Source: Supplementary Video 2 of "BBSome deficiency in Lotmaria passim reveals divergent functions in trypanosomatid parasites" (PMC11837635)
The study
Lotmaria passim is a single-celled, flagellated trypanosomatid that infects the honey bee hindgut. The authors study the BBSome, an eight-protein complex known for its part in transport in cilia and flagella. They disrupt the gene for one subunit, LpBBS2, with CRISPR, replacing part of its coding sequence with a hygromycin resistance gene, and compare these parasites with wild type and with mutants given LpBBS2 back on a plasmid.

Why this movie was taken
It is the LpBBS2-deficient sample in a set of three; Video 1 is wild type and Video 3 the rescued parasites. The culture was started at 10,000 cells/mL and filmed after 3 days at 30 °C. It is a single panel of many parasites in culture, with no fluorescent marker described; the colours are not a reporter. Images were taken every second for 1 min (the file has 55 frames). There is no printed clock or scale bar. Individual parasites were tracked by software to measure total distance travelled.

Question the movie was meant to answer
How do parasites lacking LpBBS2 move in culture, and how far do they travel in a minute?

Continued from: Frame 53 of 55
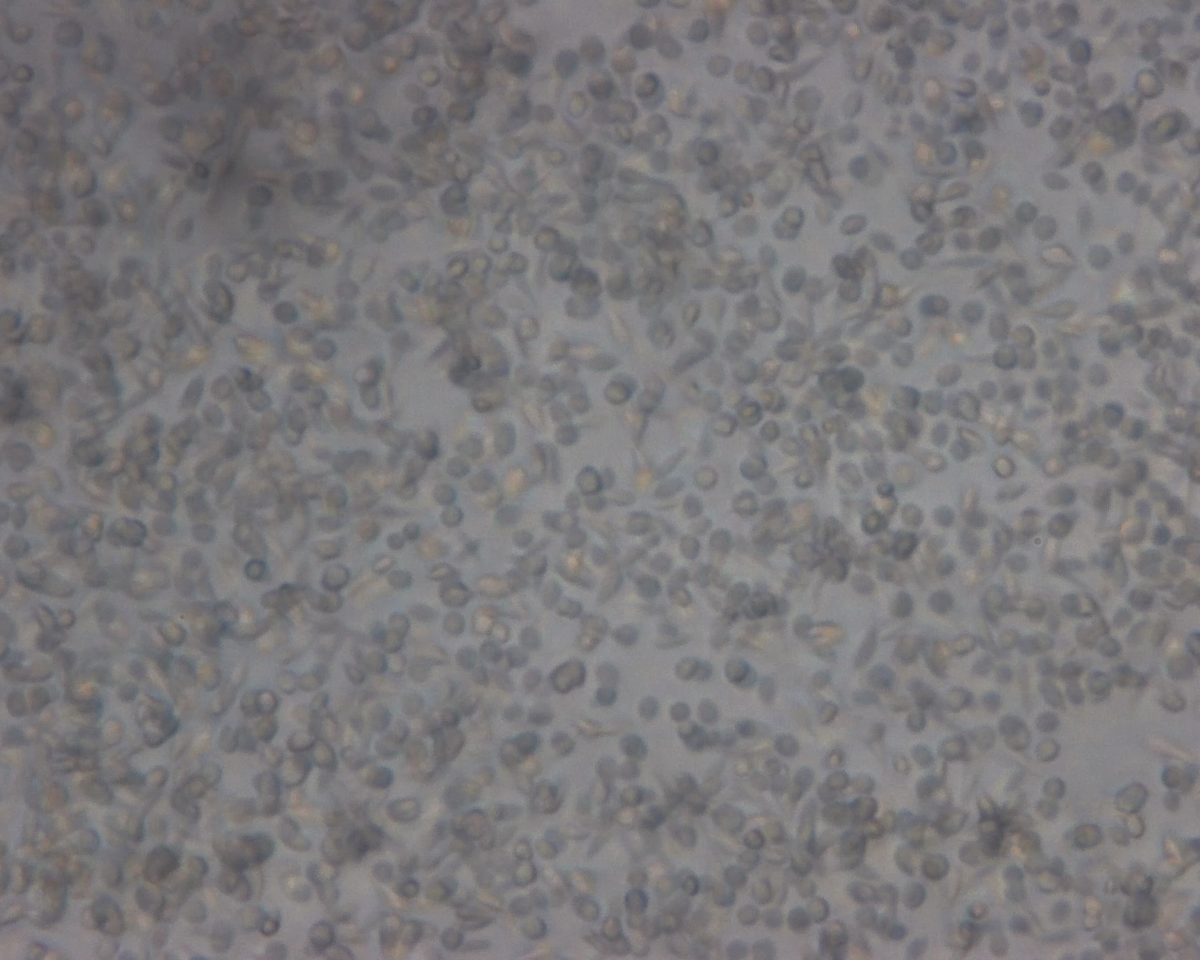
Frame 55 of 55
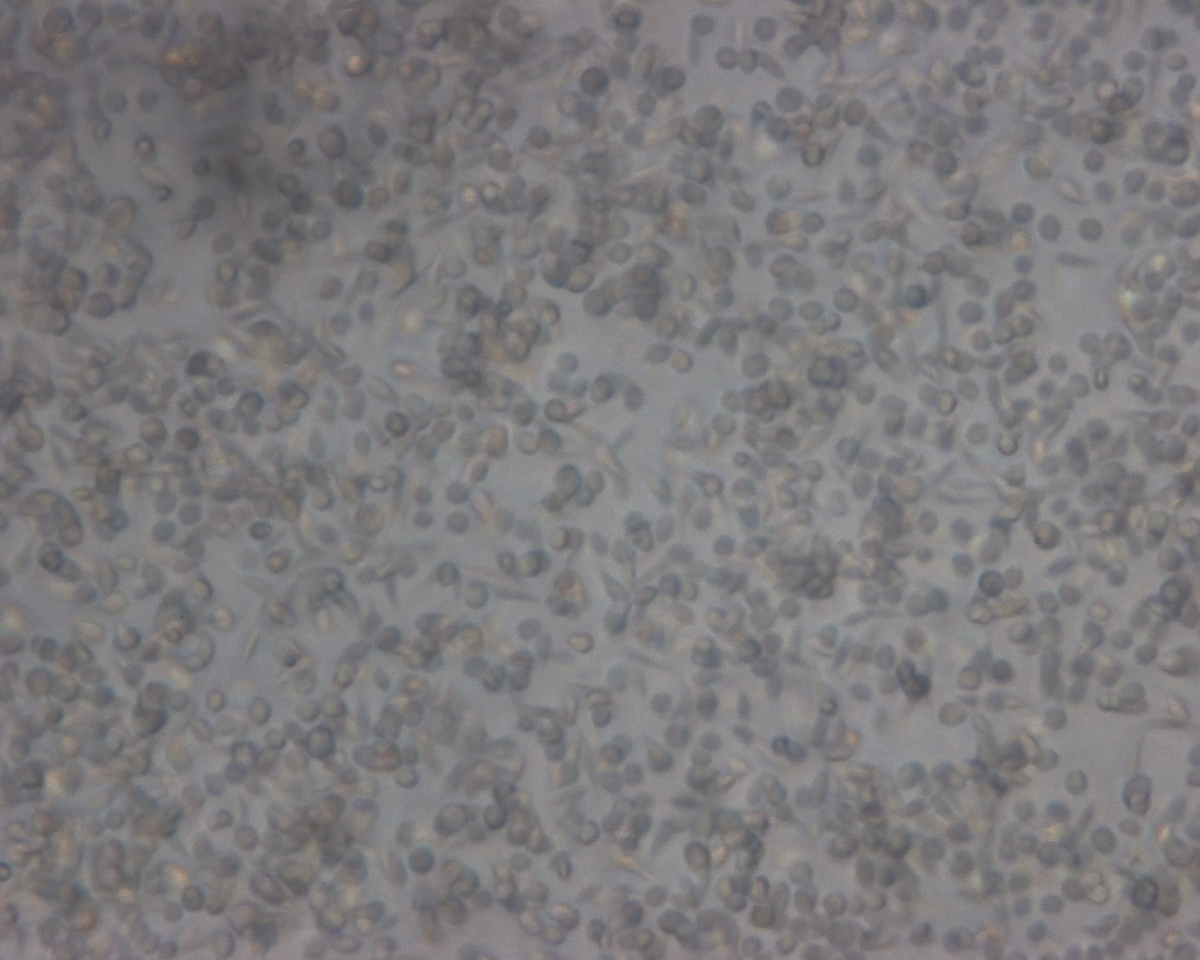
The LpBBS2-deficient parasites keep swimming to the end: most free cells, the slender ones above all, are again rearranged at both one-second steps, so flagellar propulsion lasts the whole recording. A large oval cell near the lower-right open fluid behaves differently. With a smaller cell pressed against it, it stays within about half a cell width for two seconds while its neighbours change. In the final frame it appears to carry a thin, bent filament several cell widths long. This is probably a flagellum, which would mean that some rounded mutants still build a long one yet make little headway, but no filament is seen on the same cell in the two preceding frames, and an overlapping or passing neighbour cannot be excluded.

The nearby rosette first splays its slender bodies to one side, then becomes a looser group displaced two or three cell widths that way, as uneven flagellar pulling could produce. The larger clump right of centre stays within about a cell width and compacts again. Motility therefore does not require intact LpBBS2, but it is uneven, and how much average travel is reduced must come from tracks compared with wild type and rescue.

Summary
*Lotmaria passim* swims by beating a single flagellum. The BBSome sorts membrane proteins in and out of cilia and flagella in other organisms, so losing LpBBS2 could alter the flagellum without removing its motor; *Leishmania* lacking BBS1 still swims in culture (PMC3916885). After three days these mutants had grown into a dense mixture of round and slender cells, with clumps already present at 0 s. Slender cells and most round cells rearranged at each one-second step through 54 s, with no visible decline, but a minority of round cells, roughly one in five or six, stayed within half a cell width for a second. Flagellar beating is the likely cause of the movement, although beats were not resolved.

Clumps stayed more local. Two lay right of centre. The upper one drifted slowly, nearly vanished at about 26 s, was back a second later and then loosened and became hard to follow. The larger one below it repeatedly opened and tightened within a few cell widths until the end. Another at lower right crept, paused, moved about two cell widths toward the middle at about 45–48 s, then paused again. Unequal pulling by attached cells, or pushes from swimmers, could explain this independent travel.

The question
This movie answers the question partly. LpBBS2-deficient parasites are motile: free cells change places throughout (frames 1–7, 24 and 53–55 are good examples), while clumps move slowly and in different directions (frames 14, 44–49), which argues against a shared current. They also include slow cells: round cells can be seen holding their places in frames 49–50 and 53–55. The wild-type and rescued movies point the same way. After one second the mutant field still partly resembles itself (image correlation about 0.1), whereas the wild-type and rescued fields do not (below 0.01), so more of the mutant population stays in place. Clumps, cell density and passive round cells may contribute to that difference.

It does not show how far the cells travel in a minute. Fast cells cannot be matched reliably between images one second apart, and there is no scale bar. A reduction in travel is therefore supported in direction but not measured here.

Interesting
1. Many mutants look round: about half of the outlined cells, against about one in seven in the wild-type and rescued movies (frames 1, 55). The difference is clear, and its reversal by LpBBS2 argues against end-on viewing or culture age alone; density was not matched exactly. Deleting the flagellar calcium-binding proteins, one of whose sorting sequences lies close to the BBSome, also gave *L. passim* short bodies, short flagella and reduced motility (PMC10939215). Fix cells from all strains through the growth curve and measure body shape and flagellum length. The possible long filament beside one oval cell in frame 55 makes this worthwhile.

2. Clumps and rosette-like groups persist while rearranging (frames 17–30, 41, 53). Wild-type *L. passim* forms rosettes with flagella toward the centre (PMC10939215), and splayed groups appear in the wild-type movie here, so attachment through flagella is plausible and not specific to the mutant. Whether it is more frequent without LpBBS2 is unknown. Count clumps blind in all three strains at matched density, and image contacts by electron microscopy.

3. The slow fraction is mostly round. Weak beating, a short flagellum or passive jostling could each explain it. Confidence is good that such cells exist, low on the cause. A sparse patch below centre that lasted from about frame 30 to 48 before cells moved in fits slow mixing, but cells above or below focus might also explain it. Track diluted cells at high frame rate, scoring shape, beat, path length and net displacement for each cell.

